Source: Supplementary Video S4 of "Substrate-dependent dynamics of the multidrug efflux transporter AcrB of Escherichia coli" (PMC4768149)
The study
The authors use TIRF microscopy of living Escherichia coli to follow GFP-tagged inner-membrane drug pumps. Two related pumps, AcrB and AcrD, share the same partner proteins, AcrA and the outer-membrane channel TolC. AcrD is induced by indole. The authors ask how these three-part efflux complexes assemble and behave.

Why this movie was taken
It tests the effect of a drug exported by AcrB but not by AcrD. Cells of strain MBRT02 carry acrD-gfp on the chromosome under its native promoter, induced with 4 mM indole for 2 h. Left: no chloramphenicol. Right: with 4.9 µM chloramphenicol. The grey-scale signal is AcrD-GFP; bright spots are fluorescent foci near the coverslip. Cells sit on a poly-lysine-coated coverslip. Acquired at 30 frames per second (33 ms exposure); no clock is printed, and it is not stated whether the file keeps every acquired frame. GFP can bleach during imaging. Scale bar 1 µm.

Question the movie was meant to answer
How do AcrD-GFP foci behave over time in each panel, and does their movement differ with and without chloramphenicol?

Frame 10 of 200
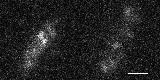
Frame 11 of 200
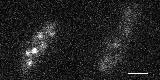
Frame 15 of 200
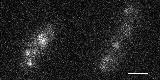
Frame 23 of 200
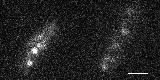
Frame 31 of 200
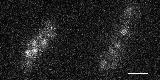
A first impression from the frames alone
The treated cell also has places where AcrD returns after seconds of absence. Seen: an AcrD focus just off mid-cell appears in about the same place (within roughly 0.1 µm by eye) in frames 6-18, again around 46, 64 and 91, and once more at 165. A second place toward the opposite pole is lit in frames 18-40, diffusely around 52-63, and again at 109-120. My notes treated these mostly as short-lived foci and stressed drift and loss of pattern. Inference: with the drug, some stationary acceptor sites may remain but be occupied less often, so the difference would be in occupancy more than a complete loss of holding. The mid-cell focus then moves off in frames 177-198, which would fit release from a site. Alternatives are chance return of dim wandering pumps, preferred mid-cell membrane, or uneven contact with the coverslip.

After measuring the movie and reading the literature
Apparent pump returns are mostly one lasting spot
In one drug-treated cell, four of five sightings of a pump spot that seemed to leave and come back belong to one near-unbroken three-second presence, and spots there reappear where others ended about as often as in a control cell lacking the partner channel.

What cannot be tested comes first. TolC is not labelled, there is one treated cell, and no acrD-gfp ΔtolC cell exists in the files. What holds or releases these pumps is therefore untested.

The first reader saw AcrD foci at the same two places in frames far apart and proposed acceptor sites that are occupied less often with drug. The light is there. At the mid-cell place, four of the five sightings are not returns: a focus is found within 0.1 µm of it in 86 of 95 frames from 6 to 100, with no gap over 7 frames, about 0.2 s. It dims in frames 26-62, and a second focus comes alongside around 51-57, so an unseen swap of pumps is possible.

The second place does go dark for about two seconds, 0 of 37 frames, and is lit again. But its foci wander over 0.35 µm and are mobile by the paper's cut-off.

The cell shifts by about 0.2 µm. The focus of frame 165 lies on the original spot on the screen but 0.17 µm from it relative to the cell. It crosses the site near frame 170 and moves on, so its later departure is a mobile pump travelling rather than release from a long-held site. Simulated chance visits of this kind occur in 4-20% of runs at 0.1 µm and 7-55% at 0.2 µm.

Tracks re-start near an ended one in 6 of 105 pairs here, 3 of 81 in the AcrB ΔtolC cell and 10 of 60 without drug. Free simulations give about 2%, blinking sites 7-9%. The treated value is intermediate: weak re-use is possible, not shown.

Measurements against my reading: the full second track at mid-cell (58-113) is mobile, 0.78-0.83e-2 µm², though 58-100 alone is 0.33e-2 in cell coordinates and 0.50e-2 on screen; the mid-cell site is occupied again in 15 of 37 late frames; and my linking understates mobility, since my ΔtolC values lie below the paper's.

What remains is ordinary. Four of 11 tracks are stationary with drug, 9 of 14 without, 1 of 12 without TolC; neither difference is significant. This fits the paper's unplotted statement that chloramphenicol decreased the stationary AcrD fraction. Decisive would be many treated cells, longer-lived label, TolC as drift marker, and acrD-gfp ΔtolC cells.

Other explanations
1. Fixed acceptor sites re-used by new pumps (first reader), ~0.1. For: re-starts 6/105 (0.057) lie between simulated free diffusion (0.016-0.022) and simulated blinking sites (0.074-0.093), and 6 exceeds every free simulation (0-3 per movie); A's site lit again in 15/37 frames after 164; drift-corrected first-vs-last-third pattern correlation 0.45-0.54 exceeds most free simulations. Against: ΔtolC 3/81 (0.037) and 7/81 vs 8/105 at 0.15 µm; B's foci mobile; A's bright return starts 0.17 µm off and passes through; 3 of the 6 re-starts are at a lower site (106, 58) that keeps a dim signal (7-17 vs in-cell median 2-5) between tracks.

2. Chance visits after frame 100 (A) and at 100-123 (B); part of the best explanation. Simulated chance that a mobile focus stays >=6 frames near a vacated point within 99 frames: 0.04-0.20 at 0.1 µm, 0.07-0.55 at 0.2 µm. Two places with such a visit is less ordinary than one, but the places were chosen after seeing them.

3. Blinking or partial bleaching of a pump still in place, ~0.3 for the dim stretches of A and the lower site. Fixed foci in the untreated cell flicker in place too. Not separable.

4. Swap of pumps at A near 51-57, ~0.15. A second focus came alongside; unresolvable.

5. Preferred membrane or uneven contact, ~0.05. Not directly tested; foci do not brighten together. Cell roll is not excluded.

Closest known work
Nearest opened: PMC4768149 (source): same movie; reports a stationary/mobile mixture and fewer stationary AcrD foci with drug; does not test re-use of sites. PMC8300762 (opened, passages): competition experiments in E. coli argue that the AcrA-AcrB complex dissociates very slowly; biochemical, no imaging, no AcrD. PMC5419744 (search abstract only, not opened): polymerases swap at a persisting replisome; different machine. Nine searches (37 list them all) found no in vivo report of repeated occupation of efflux sites, in open papers by title and abstract only. Left as new: nothing established; only the correction that the apparent returns come from sparse frames.

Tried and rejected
Re-start test: treated exceeds simulated free diffusion but not ΔtolC, so not used as support. It does respond to simulated blinking sites (0.074-0.093 vs 0.016-0.022) and to the untreated and tolC+ cells (10/60, 6/25), but gave 1/29 in the complemented cell, where foci rarely vanish. Third-by-third pattern correlation (first vs last): untreated 0.91, tolC+ 0.75, complemented 0.80, ΔtolC -0.38, treated 0.25 raw and 0.45-0.54 corrected; free simulation means 0.15-0.27 with single runs to 0.62, two fixed foci 0.53-0.68. The corrected value speaks for some fixed structure but cannot tell lasting foci from returns. Drift by outline fit is uncertain by ~1 px and its y trend may reflect uneven bleaching, so raw and corrected values are both given. Bleaching steps at A not counted: too noisy.

